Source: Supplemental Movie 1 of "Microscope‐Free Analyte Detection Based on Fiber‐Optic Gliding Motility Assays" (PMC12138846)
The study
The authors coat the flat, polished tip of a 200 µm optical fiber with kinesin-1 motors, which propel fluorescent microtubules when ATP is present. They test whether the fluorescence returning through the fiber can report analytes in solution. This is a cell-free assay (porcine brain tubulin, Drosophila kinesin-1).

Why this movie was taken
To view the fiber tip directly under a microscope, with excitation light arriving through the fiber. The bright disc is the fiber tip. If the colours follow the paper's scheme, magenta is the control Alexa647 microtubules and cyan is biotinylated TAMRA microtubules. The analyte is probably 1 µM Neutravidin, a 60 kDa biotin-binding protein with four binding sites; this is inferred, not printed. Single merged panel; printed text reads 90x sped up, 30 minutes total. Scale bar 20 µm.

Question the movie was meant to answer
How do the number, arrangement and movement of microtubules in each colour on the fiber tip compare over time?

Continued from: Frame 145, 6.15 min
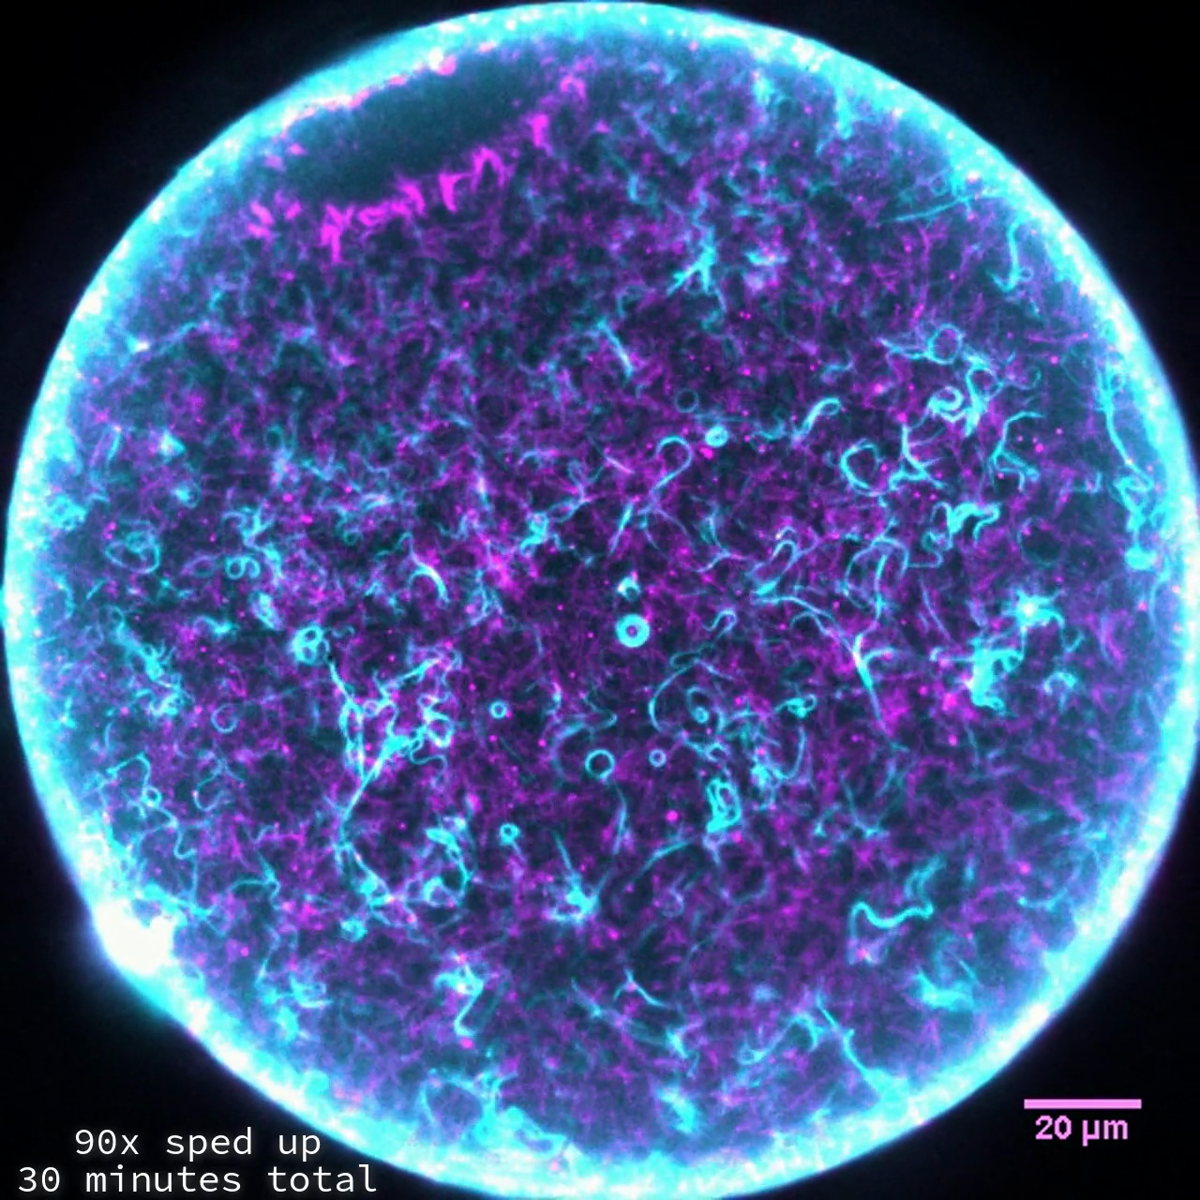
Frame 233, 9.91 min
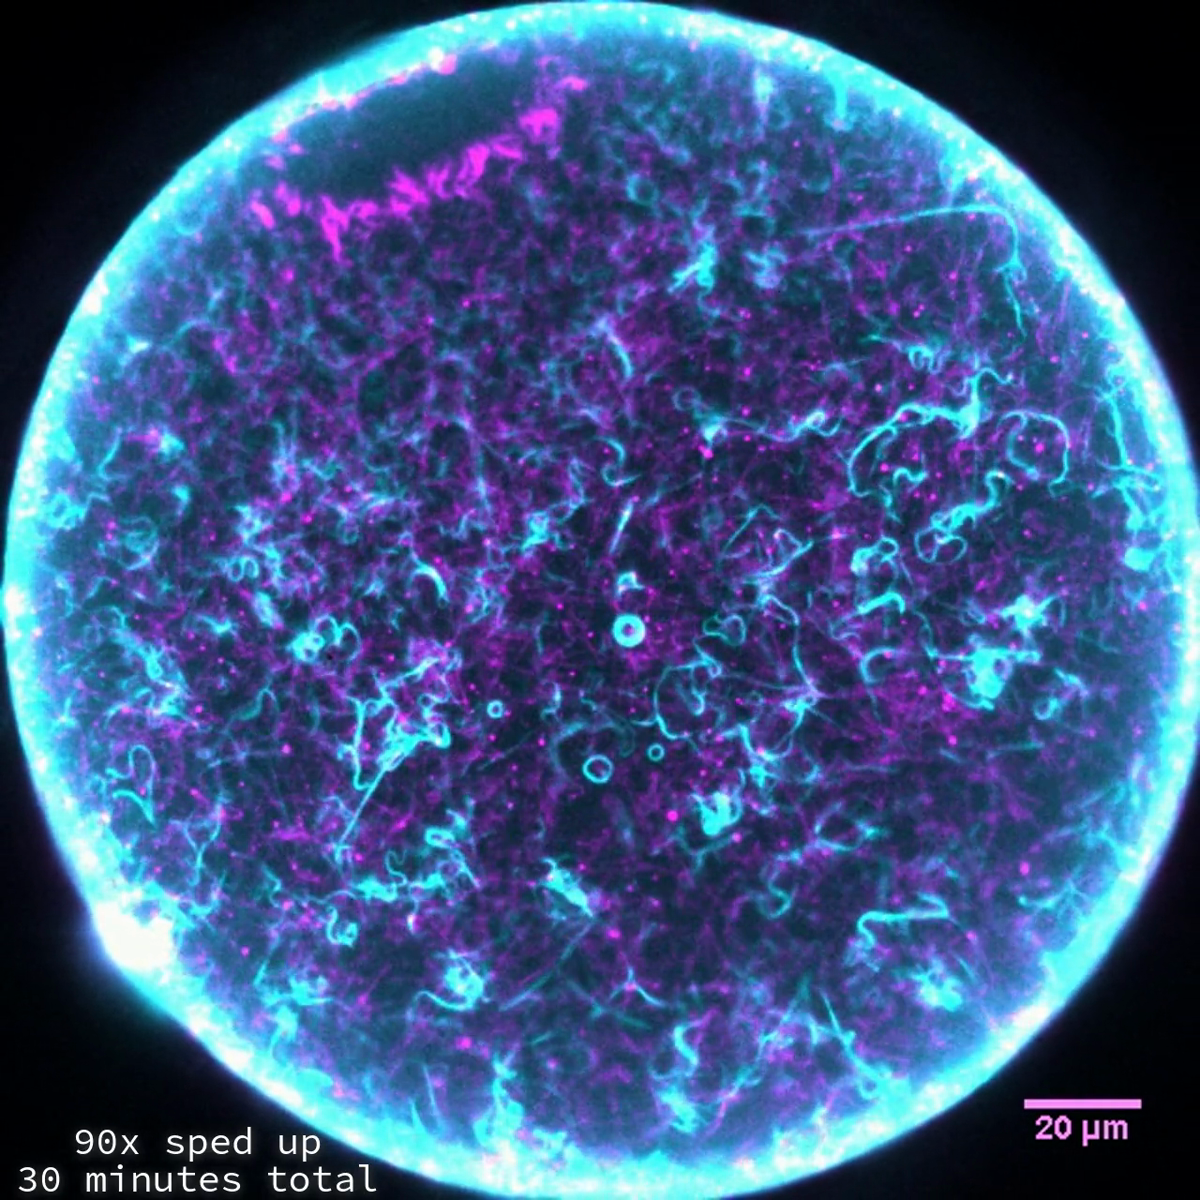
The TAMRA network is still being remodelled, as motors probably keep pulling some structures apart while drawing others together. Below the centre, a small tailed ring opens into a hook, straightens into a strand, and is absorbed by the clump beside it. This corrects my view that spooling is a one-way fate: rings probably stay closed only if enough biotin links hold them or nothing snags their ends. The thick annulus and its two smaller neighbours persist almost unchanged.

The taut forked cord holds for about two minutes, then breaks up or is pulled apart, leaving short arcs, while the elongated loop below the centre collapses into a compact clump. Elsewhere filaments still join: an open ring merges with the neighbouring tangle into a long arc, and a gently curved cord near the edge lengthens to nearly 40 µm.

Alexa647 filaments keep rearranging without coiling, so motors remain active. Their tufts thicken further along the bare patch, while the mesh elsewhere looks patchier. Alexa647 signal falls by roughly a sixth, whereas stuck Alexa647 puncta barely dim, so filaments leaving or moving elsewhere explain this better than bleaching.

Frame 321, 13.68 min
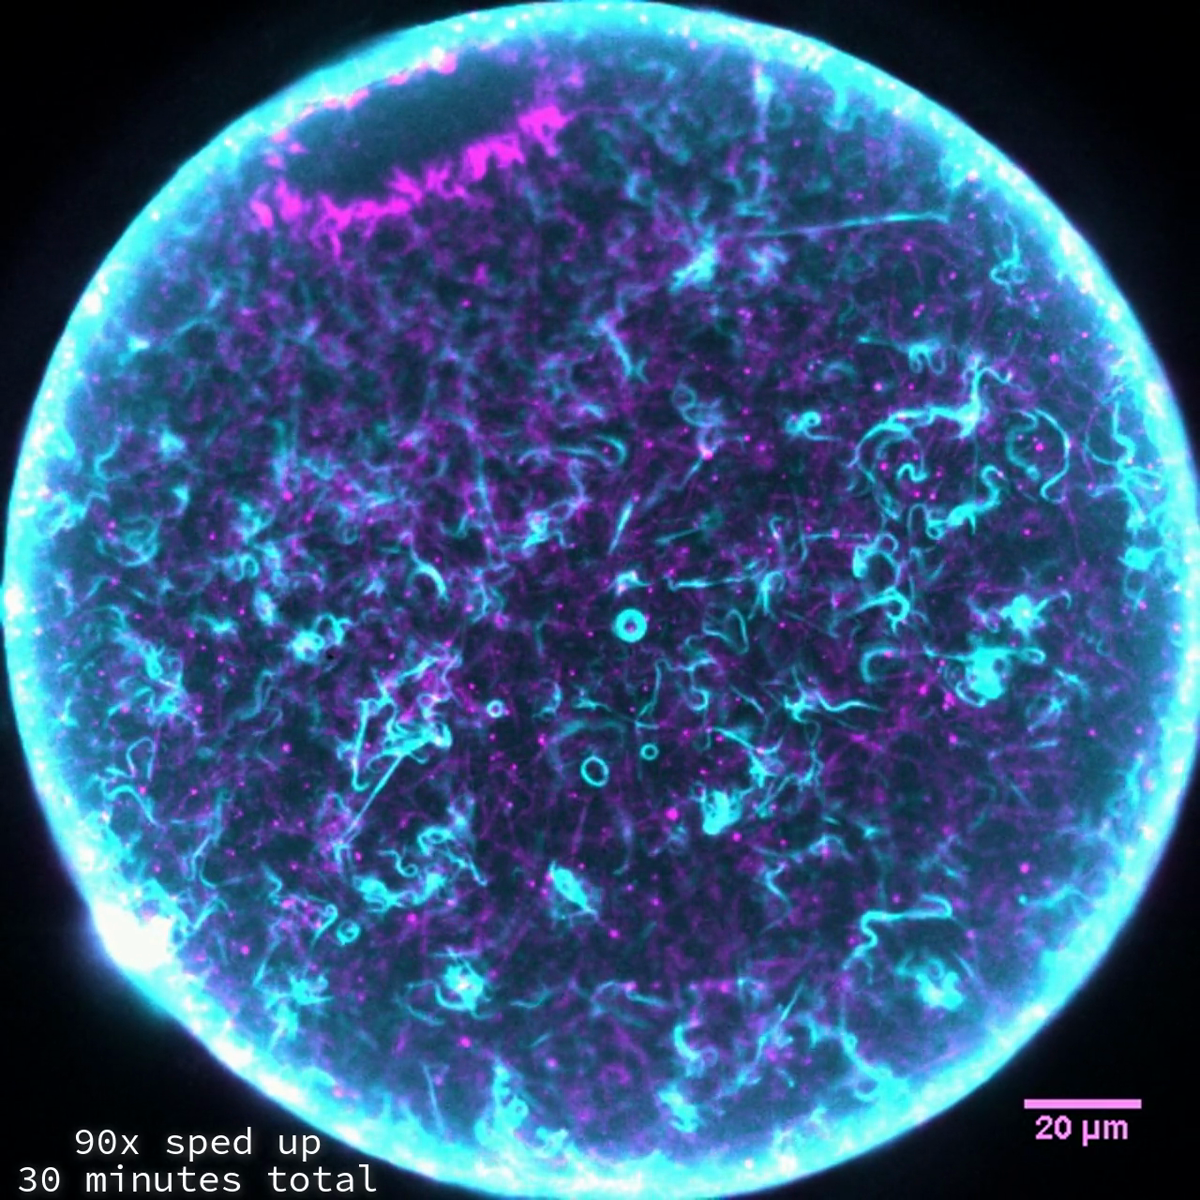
The TAMRA network is settling into jammed clumps and closed rings, while motors go on reworking the strands between them. The annulus, its two smaller neighbours and most large clumps hardly change, as expected where many biotin links or opposing motor forces hold filaments. Above and to one side of the annulus, a wavy strand loses its connection to a neighbour and tightens within about two minutes into a compact coil, so a freed strand can still wind up. Just below and to one side of the annulus, a long arc straightens into a kinked line within half a minute. By 12.4 minutes a straight strand runs from the small clump above the annulus and then stays, probably held taut.

Structures also come apart: the long cord near the edge loses its hooked end, leaving a straight segment and a separate curled tuft. The bend may have broken, as microtubules often do when they are pinned and strongly bent by kinesin-1 (PMC9719553), or links may have let go.

The Alexa647 mesh still rearranges but looks thinner, especially below and beside the centre. Its stuck puncta keep nearly all their brightness, so bleaching explains little of this; detachment, breakage or accumulation along the bare patch probably do.

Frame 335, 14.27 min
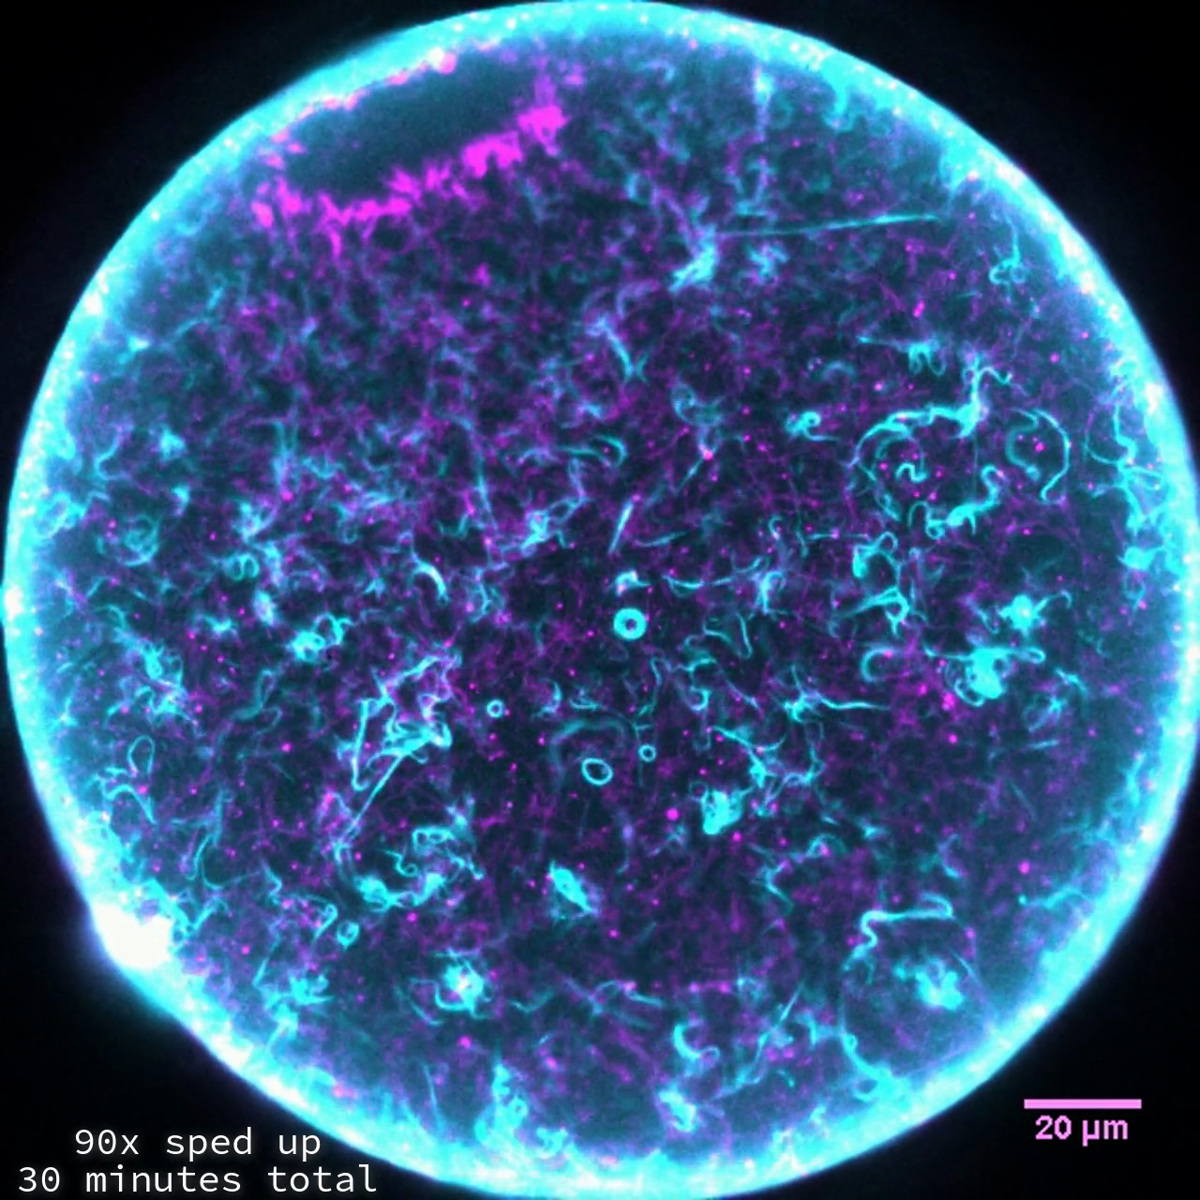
The jammed TAMRA framework holds over these 35 seconds, while motors work on its loosest parts. The annulus, the smallest rings and the large clumps keep their places. The oval ring below the centre stays closed and keeps roughly the same proportions, but its long axis tilts by about 30° in the first 25 seconds and then stops. That is the first hint here that motors drive a closed spool around itself, although reshaping by uneven pulling could look the same. Just above that ring, faint loose strands bend into a broad arc without closing.

The strand from the small clump above the annulus slackens and looks shorter, so my earlier view that it stays taut lasted only briefly; a link or grip at its far end probably gave way. Below it, a V-shaped strand re-bends into a hooked S, as expected when motors push a filament whose leading part is snagged.

The Alexa647 mesh still changes between landmarks without coiling, so ATP and motors remain adequate, and its pile-up along the bare patch is essentially unchanged.

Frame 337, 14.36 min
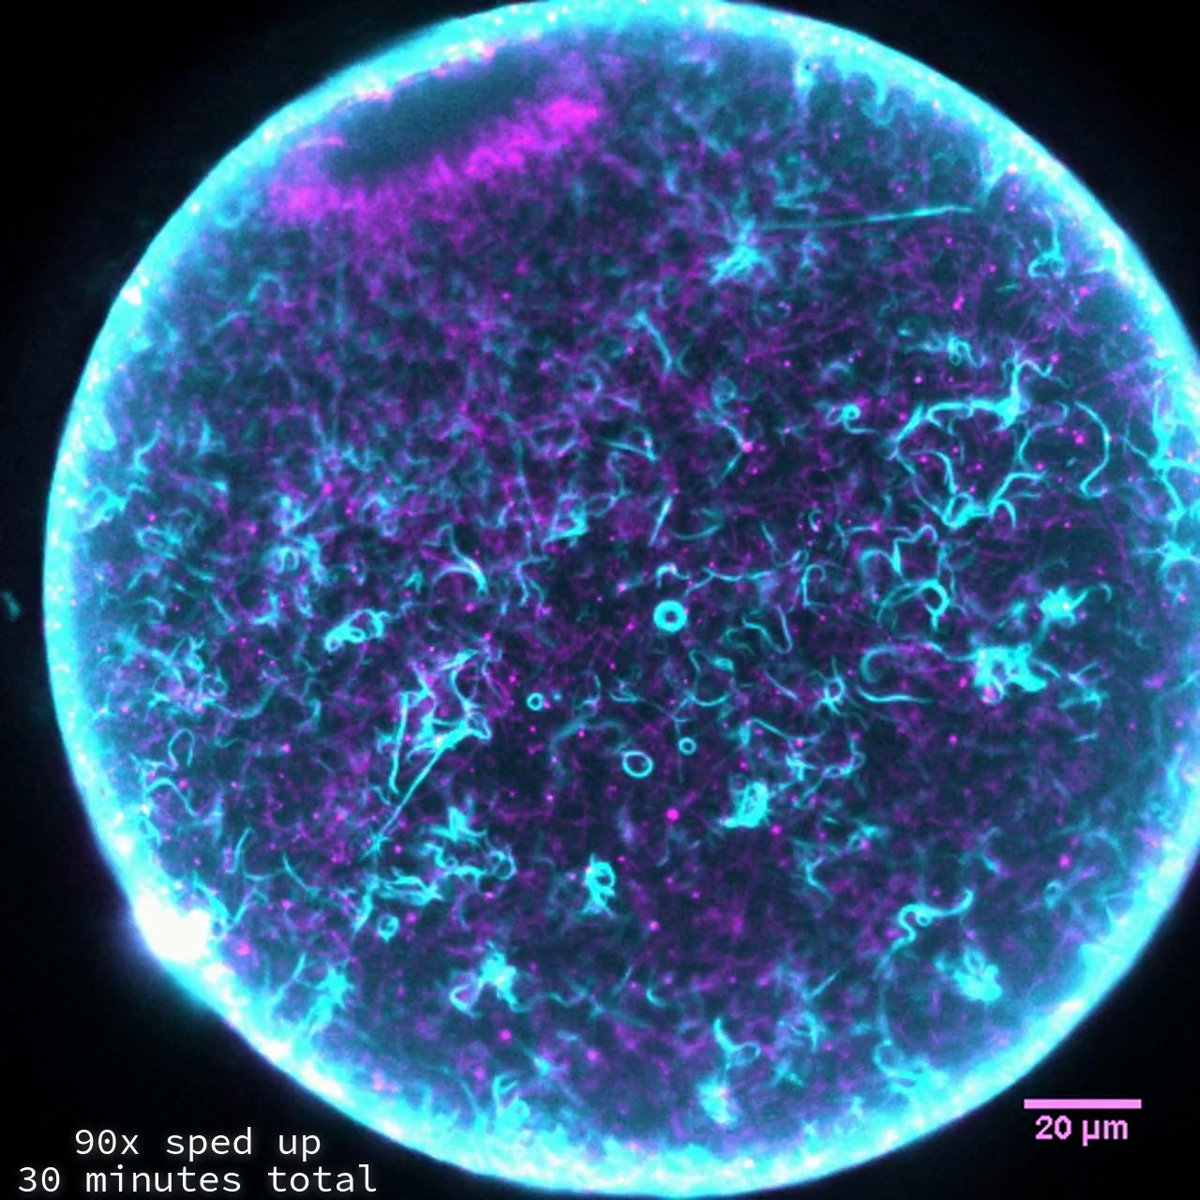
The TAMRA network keeps its anchored parts while its loose parts are suddenly rearranged, but probably not by motors alone. The annulus, both small rings and the long straight cord survive the abrupt, roughly 7 µm shift of the whole fiber, as does the framework of taut strands beside the smallest ring. The oval ring stays closed and tilted but slightly rounder, adding no evidence of rotation.

Around these anchors, the bent cord at the lower edge has gone from a straight segment to an S-curve, and the clumps below the taut framework have split into hooks and short arcs. After allowing for the shift, the TAMRA pattern has changed as much in this one step as in the previous four minutes, then returns to its usual slow change. Unhindered kinesin-1 moves filaments less than 5 µm in that time, so motor activity alone fits poorly. Either the disturbance that moved the fiber also dragged weakly held strands, perhaps by flow, or recording paused. Alexa647 signal does not drop across the step, which argues against several minutes of missed, illuminated assay but not against a dark pause.

The Alexa647 pile-up blurs along the bare patch, probably because focus has moved away, so this is not evidence of filament release.

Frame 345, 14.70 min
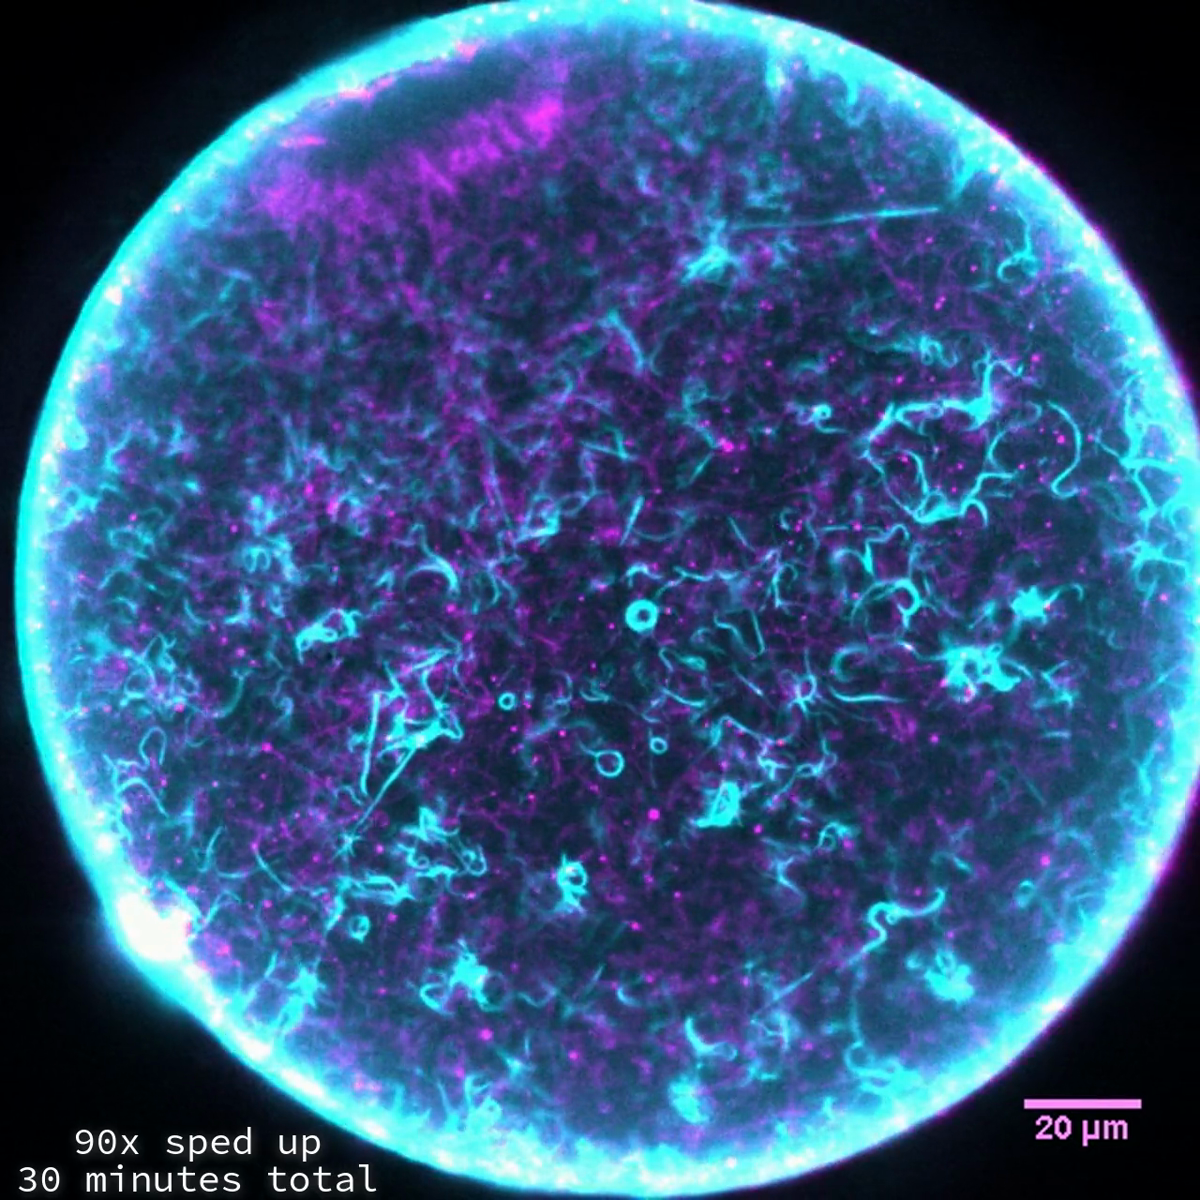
The crosslinked TAMRA network holds its architecture over these 20 seconds, while motors still reshape its loosest strands. The fiber shifts again by about 5 µm, yet the annulus, both small rings, the taut framework and the long straight cord keep their relative positions, so these structures remain attached to the tip.

The oval ring below the centre stays closed but becomes rounder. A rigidly turning oval would keep its proportions, so this weakens my earlier hint of rotation in favour of uneven pulling, though tilt or focus could contribute. Below and to one side of the annulus, the S-shaped strand opens into a straighter, sharply bent form, and nearby slack arcs become straighter segments, probably as motors pull on strands held by few biotin links.

The Alexa647 mesh still changes without coiling, so motors and ATP probably remain active. Its bare-patch pile-up looks dimmer and more spread, but the shift and a fringe between channels make filament loss or altered overlap uncertain.

